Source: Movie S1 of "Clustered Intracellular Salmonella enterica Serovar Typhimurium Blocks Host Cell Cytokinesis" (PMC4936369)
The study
The authors infect cultured human epithelial cells with Salmonella enterica serovar Typhimurium and examine whether bacteria living inside a cell affect the host cell cycle, using flow cytometry, immunofluorescence and live imaging.

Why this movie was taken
It is the uninfected control for companion movies of infected cells. It shows an hTERT-RPE1 cell (normal diploid human line) stably expressing histone H2B fused to EGFP, which marks chromatin in green. Cells were chosen for filming because their chromosomes were aligned on the metaphase plate. Left panel: bright field, with the clock (hh:mm). Right panel: H2B fluorescence (green, labelled H2B). Bright-field images were taken every 2 min but fluorescent images only every 20 min, so the green panel may not update in every frame. 61 frames, 00:00 to 02:00; widefield microscope, 63x oil objective. No scale bar is shown.

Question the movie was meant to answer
What do the shape of an uninfected cell and its chromatin do over two hours, starting from aligned chromosomes?

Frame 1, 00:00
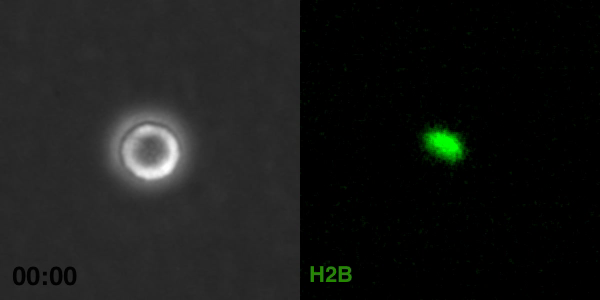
This RPE1 cell is in mitosis and has gathered its chromosomes into one compact, elongated H2B-EGFP mass near the middle of the cell, as expected of a metaphase plate. The mass is only about 1.6 times longer than it is thick, broad for a plate seen edge-on, so the plate is probably tilted or slightly out of focus. The histone label reports only chromatin; the spindle, kinetochores and cortex are unlabelled. The cell has rounded into a near-perfect sphere, and its thickness gives it the bright, refractile rim. In other cultured cells, this rounding comes from loosened substrate adhesions, a contractile actomyosin cortex and raised internal pressure, which together make room for the spindle.

At metaphase, kinetochore microtubules pull sister chromatids toward opposite poles while cohesin holds them together. Once all kinetochores are properly attached, the spindle checkpoint normally goes silent and APC/C-Cdc20 triggers the destruction of securin and cyclin B. Separase then cuts cohesin, and falling Cdk1 activity permits cytokinesis, respreading and chromatin decondensation. The frame cannot show whether the checkpoint is already satisfied; there is as yet no chromatin separation and no furrow.

Without Salmonella, this cell sets the baseline for how quickly and completely an aligned cell divides. Chromatin is sampled only every 20 min, so anaphase, which takes minutes, could fall between fluorescence images; cell shape, sampled every 2 min, will time the exit better.

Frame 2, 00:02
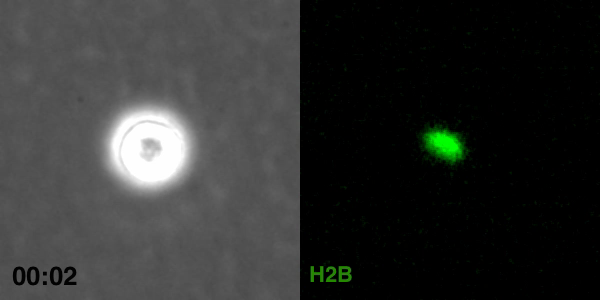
The cell is still a rounded mitotic cell and shows no sign of leaving metaphase over these two minutes. Its outline remains circular and about the same width, with no elongation along a spindle axis and no furrow, so the cortex has not begun the polarised contraction that divides a cell after anaphase onset. The much brighter cell body is not a physiological change, because the empty background brightened with it, as a change in exposure or illumination would do.

The H2B-EGFP image is the one from 00:00, so it says nothing new about the chromosomes. Sister chromatids are probably still joined and under spindle tension. Very early anaphase cannot be excluded, though, since chromatids can start to part a few minutes before the cell surface changes shape.

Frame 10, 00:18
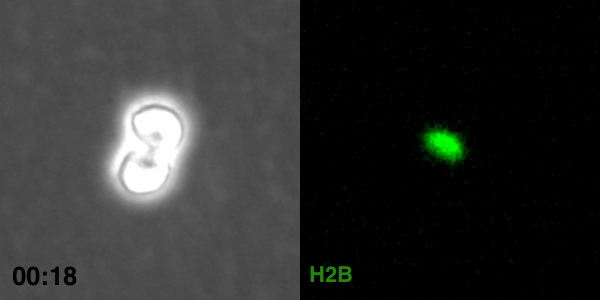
The cell has left metaphase and is dividing in two. It stayed nearly round until 00:08. By 00:10 a cleavage furrow had cut in from one flank, and by 00:12 both sides had pinched in to leave two rounded lobes. Most of the constriction thus took about four minutes, followed by only slight change to 00:18. The lobes still appear joined by a narrow waist, so abscission cannot be claimed, and neither daughter has begun to respread.

In other animal cells, falling Cdk1 activity lets the anaphase spindle recruit Ect2, which activates RhoA at the equator and drives an actomyosin ring. One-sided ingression is common and probably reflects uneven cortical contractility or a spindle lying nearer one side.

The H2B image is still that of 00:00, so its single plate does not mean unseparated chromosomes. Anaphase probably began before 00:10, and the lobes lie roughly across the original plate, as expected if the spindle positioned the furrow.

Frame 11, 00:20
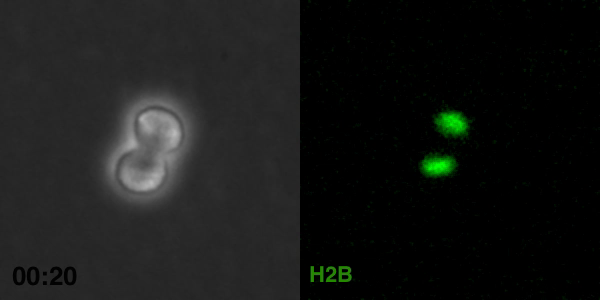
The cell has segregated its chromosomes into two sets, one in each forming daughter. This first new H2B-EGFP image since 00:00 replaces the single plate with two compact masses, confirming the anaphase inferred from the furrow. They lie along an axis roughly across the old plate, consistent with spindle-driven separation. Separation itself occurred somewhere in the 20-minute gap, probably before furrowing at 00:10.

No H2B-labelled bridge or lagging chromosome is visible between the sets, although a thin thread could escape detection at this resolution. Both masses remain dense, and the lower is still bar-like, so chromatin has not visibly decondensed. The cell is probably in telophase, when falling Cdk1 activity and phosphatases normally allow nuclear envelopes to reform; no envelope marker tests this here.

The daughters remain rounded and joined at the waist, with little change since 00:18. Their darker appearance follows the illumination, because the background dimmed too.

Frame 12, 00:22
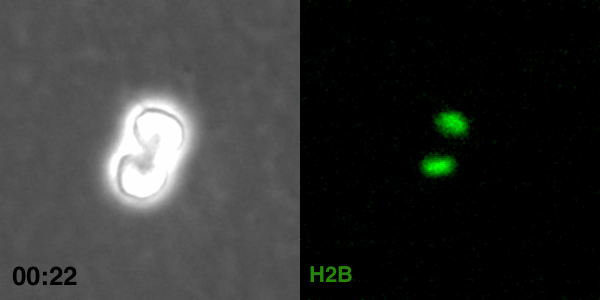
The two daughters hold their late-cytokinesis shape over these two minutes: both are still rounded, in the same place and about the same size, with the furrow between them and no respreading at their edges. The furrow has not reopened. The waist looks broader and its far flank fades only because the brighter exposure saturates the cell body, while the notch on the other flank stays as deep as before.

This pause after the fast ingression between 00:08 and 00:12 fits what is known from other animal cells, where the contractile ring slows as it closes onto the bundled microtubules of the central spindle, which become the midbody. That bridge can persist for an hour or more before ESCRT-III cuts it. Neither structure is labelled here, so this stage is a guess from shape.

The H2B-EGFP image is still that of 00:20, so it cannot show whether chromatin has begun to decondense.

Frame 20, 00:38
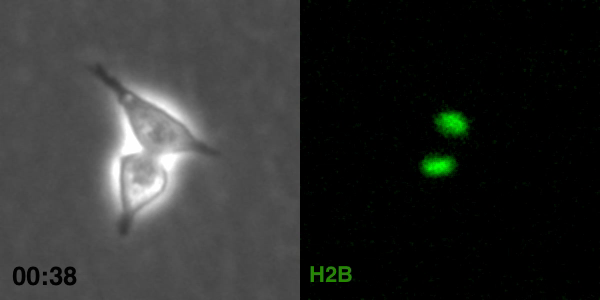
The two daughters are leaving the rounded mitotic state and reattaching to the substrate, the upper one ahead. At 00:24 both were still rounded. By 00:26 the upper daughter had begun to flatten, losing refractile brightness and drawing out a pointed process at its outer end, while the lower daughter's outer end had become pointed and carried a short process by 00:28. A second upper process grew from the opposite side from about 00:30, and by 00:38 that cell is a stretched spindle shape. The lower daughter extends one process away from its sister but keeps a thicker, brighter body.

In other cells, falling Cdk1 activity lets integrin adhesions rebuild and the stiff cortex relax, while Rac- and Cdc42-driven actin pushes the edge outward. Daughters of other human epithelial cells respread along retraction fibres left at mitotic rounding (PMC7614879). The narrow, straight processes here probably do the same, though no fibres were visible beforehand.

The daughters still meet at a narrow waist, so abscission remains unproven. The H2B-EGFP image is still that of 00:20, and its single-frame brightening at 00:30 is a display change, so nuclear decondensation during respreading is untested.

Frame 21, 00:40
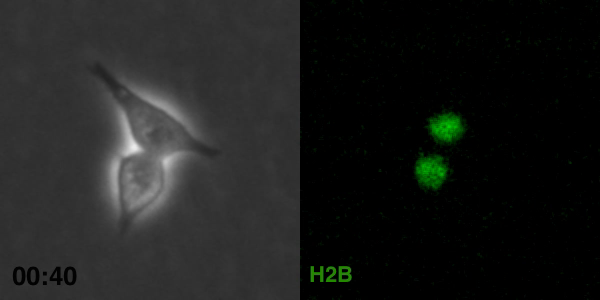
Both daughters are rebuilding interphase-type nuclei while they reattach. In the first new H2B-EGFP image since 00:20, each chromatin mass is rounder and dimmer, with its signal spread more evenly. The change is clearest in the lower daughter, whose dense bar has become a disc about 1.7 times as deep along the division axis. The total signal of each mass has fallen by only a few per cent, so the same histone is spread over a larger area. This is what decondensing chromatin should do, and bleaching would not; focus could still contribute to the apparent size.

In other human cells, loss of Cdk1 activity and phosphatase action release condensin and mitotic histone marks, while the resealed envelope imports proteins and swells the nucleus. The envelope is unlabelled here. The lower nucleus has rounded although its cell has spread less, so nuclear recovery apparently does not wait for full flattening.

No chromatin bridge or micronucleus is visible. Cell shape barely changed from 00:38, the waist persists, and the darker cell bodies follow the dimmer background.

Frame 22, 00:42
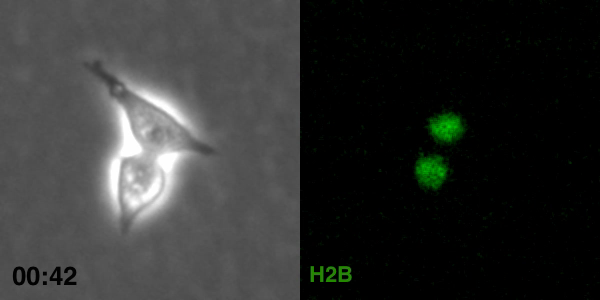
The daughters keep respreading slowly, and most of the change is at the outer process of the upper cell. That process has a forked tip reaching very slightly farther than at 00:40, as a protrusion exploring for new attachment might. The small round body with a pale centre, which lay just inside the cell body at 00:38, is travelling outward into this process. It has moved about its own diameter since then and now bulges the narrower process on both sides. Because it came from inside the cell as an intact ring, it is probably a vacuole or other fluid-filled vesicle carried or squeezed outward rather than a membrane bleb, but nothing here labels membrane.

The lower daughter still has a thick body and a single tapered process, so it continues to lag behind its sister in flattening. The waist looks marginally narrower, but the brighter exposure enlarges the halos on both sides, so further constriction is not established and the cells may still share cytoplasm.

The H2B-EGFP image is still that of 00:40. A dark spot in bright field overlaps the upper nucleus and could be a re-forming nucleolus, though that is only a guess without a nucleolar marker.

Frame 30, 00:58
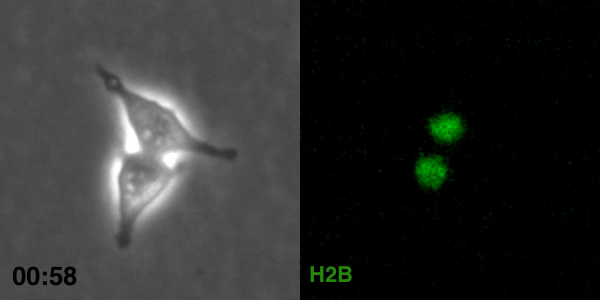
The daughters continue respreading, and the lagging lower cell is now catching up. Its thick, bright body flattens gradually. Its rounded flank straightens until, by 00:56-00:58, a new corner reaches out beside the sister cell, while its tail ends in a broader, blunt tip. The upper daughter redistributes its protrusions instead: from about 00:50 the process on its far flank lengthens steadily and gains a club-shaped end, while the opposite process loses its forked tip by about 00:50 and shortens until about 00:54, then regains a little length. That fork was therefore not a lasting attachment.

In other spreading cells, actin pushes protrusions out, new integrin adhesions stabilise some, and myosin pulls back those that grip poorly. Such competition probably sets each daughter's shape here, though neither actin nor adhesions are labelled.

The round body moved outward until about 00:46 and then held its place as the tip drew back toward it. Its persistence for the whole interval fits a vacuole. The daughters still touch at the waist, leaving abscission unresolved, and the H2B-EGFP image is still that of 00:40.

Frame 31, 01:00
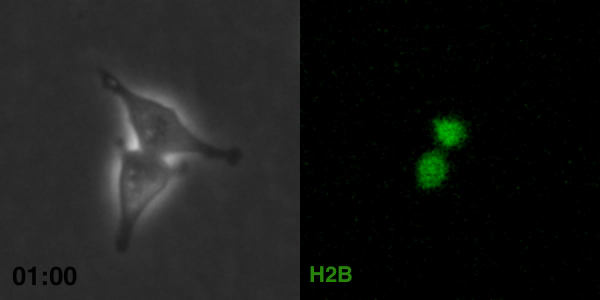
Both daughters keep their chromatin in single interphase-like masses, but the nuclei have moved nearer to each other and the lower one has grown. In this first new H2B-EGFP image since 00:40, the distance between their centres has fallen by about a tenth, mostly because the upper nucleus lies closer to the waist. The lower nucleus has become oval along the division axis and covers slightly more area, by at least a tenth, with its total signal unchanged. Both changes narrow the gap. The shift fell somewhere in that 20-minute window, while both cells were flattening, so it is not an event of the last two minutes. Reorganising interphase microtubules and their motors may be re-centring the nuclei, and pull from respreading could also contribute; none of this is labelled. No nuclear fusion or chromatin bridge is evident.

The upper nucleus is about the same size as at 00:40, so the sisters are not swelling in step, although focus could affect either outline.

Spreading continues: the lower daughter's tail reaches slightly farther, and a small dark protrusion is now apparent at its corner beside the waist, though lower exposure may simply have unmasked it from the halo. The waist persists, so abscission remains unproven.

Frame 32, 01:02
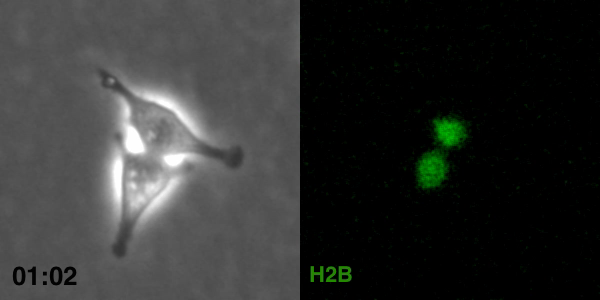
The daughters keep respreading at a slow pace, with small gains at their tips and no change in overall form. The lower daughter's tail reaches slightly farther, and the upper daughter's club-ended process is a little longer with a broader end. Its opposite process, still carrying the round body, stays about the same length. The ends probably widen where actin-driven membrane spreads and finds new adhesion, but neither is labelled.

The lower daughter also has a small dark protrusion at each corner flanking the waist. Both remain visible under the brighter exposure, so the one noted at 01:00 was not just unmasked by dim illumination. The cell is therefore probably extending on both sides of its sister as well as at its tail, moving from a tapered toward a triangular footprint.

The contact at the waist persists, and its bright pockets grow mainly with exposure, so abscission remains unresolved. The H2B-EGFP image is still that of 01:00.

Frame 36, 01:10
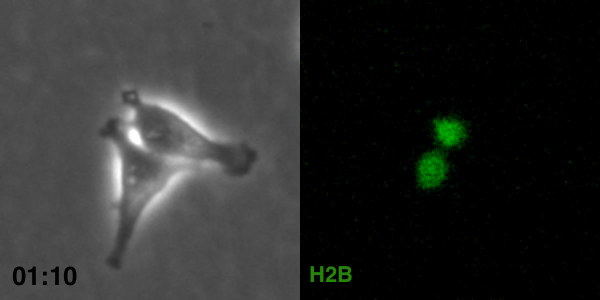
The upper daughter is polarising: it widens one end into a leading-edge-like protrusion while withdrawing the other. Its club-ended process spreads steadily into a broad, ragged fan, while the opposite process shortens, fastest after 01:06, to a stub by 01:10. The round body is carried inward with that stub, so it travels with the retracting tip. In other migrating cells, Rac-driven actin polymerisation sustains the front while RhoA-myosin contraction and adhesion release pull in the rear; a similar division of labour is probable here, though unlabelled.

The lower daughter enlarges its corner beside that retracting end into a stout, blunt protrusion and extends its tail slightly. Its other corner is no longer distinct by 01:10, having retracted or merged with its sister's edge, so a symmetric triangular footprint now looks less likely.

The bright pocket on that side has faded as the daughters flatten and abut more broadly, a contact that hides any midbody. The H2B-EGFP image is still that of 01:00.

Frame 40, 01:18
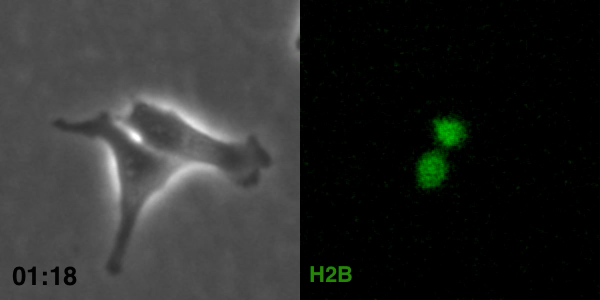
Both daughters now extend away from each other along their shared border, the upper one by polarised spreading and the lower by a new process. The upper daughter finishes withdrawing its rear stub by 01:14, leaving a blunt end, and the round body disappears as the tip is absorbed. Its front advances slowly and steadily, splitting by 01:18 into two lobes while the neck behind fills out. This supports the front-rear polarity suggested at 01:10.

The lower daughter turns its blunt corner into a long, slender process, fastest between 01:12 and 01:16 and slowing by 01:18 as its base thickens. Rapid, narrow growth like this is probably driven by actin, with adhesion and microtubule entry consolidating it later, though none is labelled. The tail also lengthens slightly. Contact between sisters could bias protrusion outward, as contact inhibition does in other cells, but this pair alone cannot show that.

The daughters remain closely apposed, so abscission is unresolved. The H2B-EGFP image is still that of 01:00.

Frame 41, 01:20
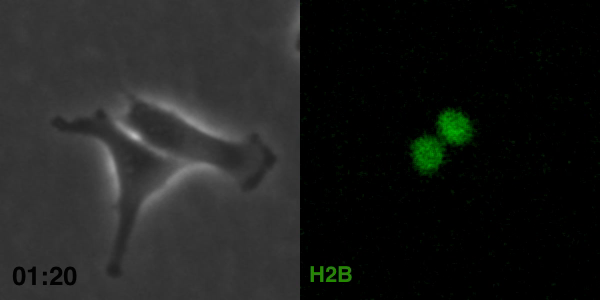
Both daughters keep single interphase nuclei that are rounder and smoother than at 01:00, and the lower nucleus has moved. In this new H2B-EGFP image, the upper nucleus has changed from an irregular outline into a disc roughly a quarter larger in projection, so nuclear swelling continues after the first decondensation, though focus could contribute. The lower nucleus now sits closer to the shared border, nearer the base of its cell's new process, so the pair lies roughly across that border. The shift occurred between 01:00 and 01:20, while that process grew, and probably reflects microtubule and actomyosin forces re-centring the nucleus in a three-armed cell. The upper nucleus lies well behind its cell's front, as in many migrating cells.

Over the last two minutes, the upper daughter filled the gap between its front lobes, forming a broad, continuous edge, so the 01:18 split was transient. A fine strand has appeared at its rear. None was visible there from 01:14 to 01:18, so it is more likely a new thin protrusion than a retraction fibre left by the withdrawn stub. The nuclei nearly touch in projection without visible fusion or a bridge; abscission remains unresolved.

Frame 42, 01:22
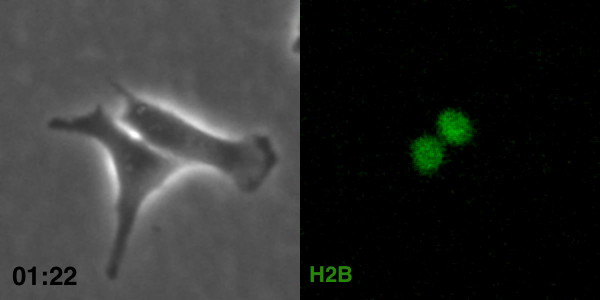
The daughters are consolidating their spread shapes rather than changing them, with only small movements at the tips over these two minutes. The lower daughter's new process and its tail each reach slightly farther, and the process looks slimmer along its shaft. The upper daughter's front holds its position as a pale, thin sheet with a darker rim. That resembles a lamella with a thickened or ruffling edge, probably maintained by actin turnover, though actin is unlabelled.

The fine strand at the upper daughter's rear has lengthened outward and darkened since 01:20, so it is growing and behaves like a thin new protrusion. It points along the path of the withdrawn process, so it may be following a remnant fibre or adhesion too fine to see. Small ring-like vesicles near that rear end could be vacuoles, perhaps including the round body drawn in with the old stub, but this is a guess.

The sisters remain closely apposed, so abscission is unresolved. The H2B-EGFP image is still that of 01:20.

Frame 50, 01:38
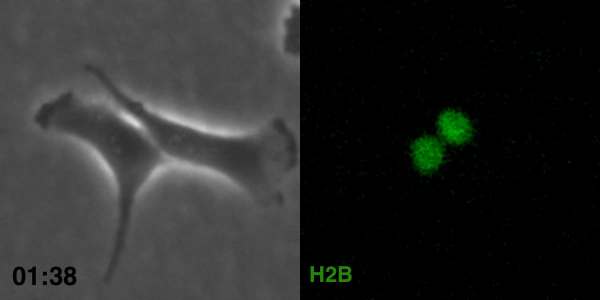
Both daughters now spread by broad, sheet-like protrusions. The lower daughter fills the notch between its slender process and the small corner beside its sister, mainly from 01:24 to 01:32, making a wide arm with a ragged, dark edge. Its tail meanwhile thins to a fine taper with little net lengthening. The upper daughter's front advances steadily as a widening pale sheet whose dark rim keeps changing. These edges are probably Arp2/3-driven lamellipodia with ruffles, while the thinning tail suggests material and tension shifting toward the new arm; actin is unlabelled.

The upper daughter's rear strand keeps growing outward and thickens into a real process by 01:28, after which it lengthens only slowly. The daughter is therefore extending at both ends, with a broad sheet in front and a narrow process behind. The rear body narrows into that process, leaving a small vesicle as a bump.

As that rear slims, the gap between sisters lengthens and their contact shortens, but abscission remains unproven. The H2B-EGFP image is still that of 01:20.

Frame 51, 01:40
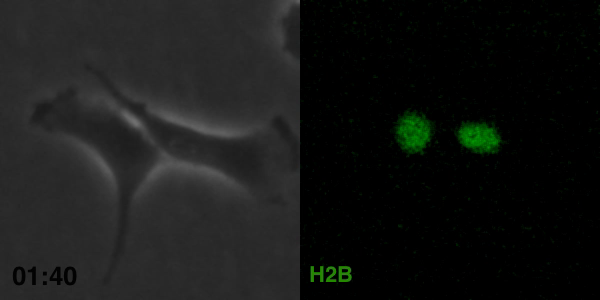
Each daughter has moved its nucleus away from the shared border and into its own spreading body, reversing the convergence seen up to 01:20. In this first new H2B-EGFP image since 01:20, a clear gap separates nuclei that had nearly touched, and the distance between their centres has grown by about three quarters. The lower daughter's nucleus lies toward its broadened arm, and the upper one has shifted a similar distance toward its front. The movement fell somewhere within those 20 minutes, while the arm widened and the upper rear slimmed. Actomyosin and microtubule forces probably carry each nucleus along as the cell polarises.

The upper nucleus is also newly oval, elongated along its cell's axis, probably squeezed by the narrowing body; a tilt could contribute. Both nuclei remain single, with no chromatin bridge, and neither has changed much in area or total signal. Small ring-like bodies in bright field overlie the upper nucleus, but the grainy H2B-EGFP image shows no reliable chromatin-poor spot that would identify a nucleolus.

Over the last two minutes, the lower daughter's arm and the upper front have each advanced slightly. The sisters still touch, so abscission remains unresolved.

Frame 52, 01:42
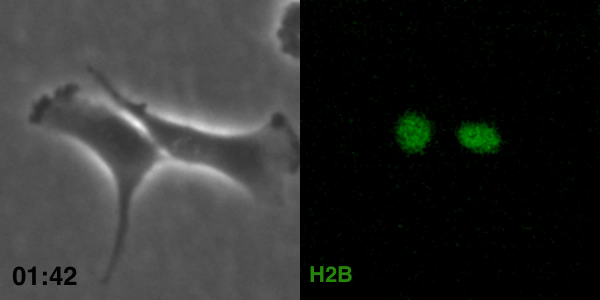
The daughters mainly remodel their leading edges over these two minutes, while their bodies, tail and rear process hold nearly the same shape. The lower daughter's dark rim breaks up into a row of small clumps along its broad arm, with little net advance. The upper daughter's front gathers one corner of its rim into a compact knob, leaving a thinner dark edge beyond it; this front now reaches the limit of the field, so its advance can no longer be judged. Such fast reshaping fits membrane ruffling, in which actin-driven edges that fail to anchor fold upward and are swept back; actin is unlabelled, so this remains probable.

A bright line now follows most of the border between the sisters, with a small bright spot near the waist. It is brighter and longer than at 01:38, which had nearly the same exposure, so the cleft between the sisters is probably opening toward the waist. This supports two distinct cell margins without showing abscission. A fine midbody bridge could still be hidden there.

The H2B-EGFP image is still that of 01:40, so nuclear movement is untested.

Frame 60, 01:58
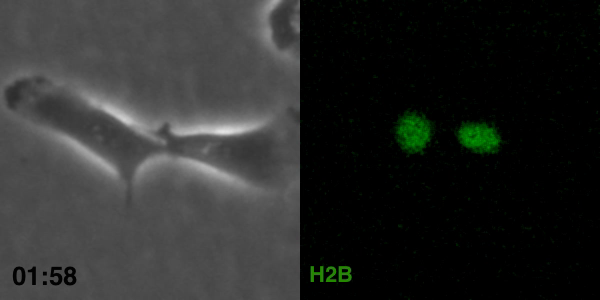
Both daughters are withdrawing their side processes and polarising in opposite directions, pulling into one line end to end. The upper daughter's rear process was still long at 01:44 but had collapsed to a dark stub by 01:48, which moved toward the waist. The lower daughter's tail hardly changed until 01:46, then drew back, fastest from about 01:54, leaving a short spike by 01:58 as its arm advanced steadily behind a ruffled, dark edge. This supports the earlier idea that the arm was winning over the tail. Lost adhesion followed by myosin contraction probably drives the withdrawals, though neither is labelled. The upper daughter's front knob has merged into a rim that lies mostly out of view.

As the bodies draw apart, the cleft between them deepens and their contact shrinks to roughly a third of its length, leaving a narrow neck. That looks like traction stretching the junction. A pale border still crossed this contact until 01:54, but by 01:58 the neck looks continuous, so abscission remains unproven. The effect of such tension depends on the cell: it delays abscission in HeLa cells (PMC9730121) but can rupture the bridge in human fibroblasts whose midbody has dissolved (PMC5823655).

The H2B-EGFP image is still that of 01:40, but ring-like bodies over the upper nucleus move toward that cell's front in bright field, so the nucleus is probably moving with them.

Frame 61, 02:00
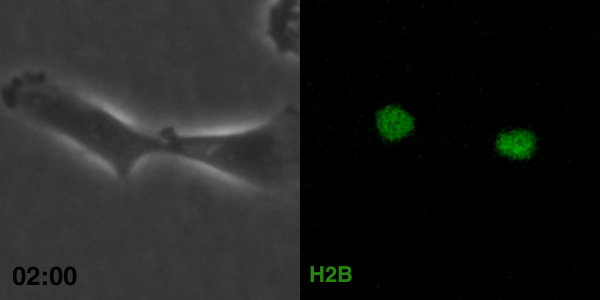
Each daughter has carried its nucleus farther into its own body, so the nuclei separate as the cells pull apart. In this first new H2B-EGFP image since 01:40, the distance between them has nearly doubled, with the upper daughter's nucleus moving farther. The shift fell somewhere in that 20-minute window and follows the directions in which the cells polarised, so the nuclei travel with their migrating cells. Actomyosin and microtubules probably provide the force, but the movie does not test this. The upper nucleus remains oval; neither has clearly enlarged, and no chromatin bridge or micronucleus is visible.

Over the last two minutes, the lower daughter's tail has withdrawn from a spike to a blunt corner, its front keeps ruffling, and the upper daughter's rear stub is more compact beside the neck.

In two hours, this uninfected cell went from aligned chromosomes to two respread daughters, each with one interphase-like nucleus. The narrow neck still looks continuous, so final abscission was never demonstrated.

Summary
An RPE1 cell with a metaphase plate divided, and its daughters respread and moved apart. At mitotic exit, loss of cohesin lets the spindle separate sister chromatids, while falling Cdk1 activity permits furrowing, chromatin decondensation and renewed adhesion; this sequence is known from other work and was not labelled here. The cell stayed round until 00:08, furrowed by 00:10 and formed two lobes by 00:12. H2B-EGFP showed two compact chromatin masses at 00:20. Respreading began between 00:24 and 00:26, the upper daughter leading. By 00:40 the masses were rounder and dimmer with almost unchanged total signal, so they were probably decondensing. The nuclei kept enlarging until about 01:20, the lower one ahead at 01:00, and then changed little in size. From about 01:10 the upper daughter advanced a broad front, and the lower did so by 01:32; the upper one also grew a thin rear process from 01:20. Between 01:44 and 02:00 both withdrew side processes and pulled in opposite directions, probably through actomyosin contraction and adhesion turnover. Their nuclei separated, but a narrow neck still appeared to join the cells.

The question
The movie answers clearly for this one cell. Starting from aligned chromosomes in a round cell (00:00), the cell cleaved within about 12 minutes (bright field 00:10-00:12), split its chromatin into two sets (H2B, 00:20), then flattened into two elongated daughters, each with a single nucleus (00:38-02:00). No chromatin bridge, lagging chromosome or micronucleus was visible in the fluorescence images, which were taken 20 minutes apart.

It answers only partly on timing and completion. Anaphase onset fell somewhere between the 00:00 and 00:20 fluorescence images, probably before 00:10, and abscission was not shown. One cell cannot define the normal range or show any effect of infection.

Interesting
1. The sister nuclei drew about a fifth closer between 00:40 and 01:20, then moved apart, to more than three times that distance by 02:00, as the cells polarised. Nuclear position may switch from re-centring to following migration. I am confident of the movement but unsure of the mechanism. Faster imaging with labelled microtubules, plus dynein or myosin inhibition, could test it.

2. The daughters flattened asynchronously from 00:26, yet the slower one had already rounded its nucleus by 00:40 and enlarged it further by 01:00, ahead of its sister. Nuclear recovery may therefore not require full spreading. Confidence is moderate, because focus or nuclear tilt could alter apparent shape. Envelope and adhesion reporters, on weakly and strongly adhesive surfaces, would test this across many sister pairs.

3. The sisters polarised in opposite directions while in contact, stretching their junction to a neck by 01:58. Contact may guide polarity. Tension could delay abscission, as in HeLa cells (PMC9730121), or help break the bridge, as in some human fibroblasts (PMC5823655). The geometry is clear, but causality is speculative. Midbody and ESCRT-III markers, Rac sensors, traction microscopy and laser cutting of the neck could separate these ideas.

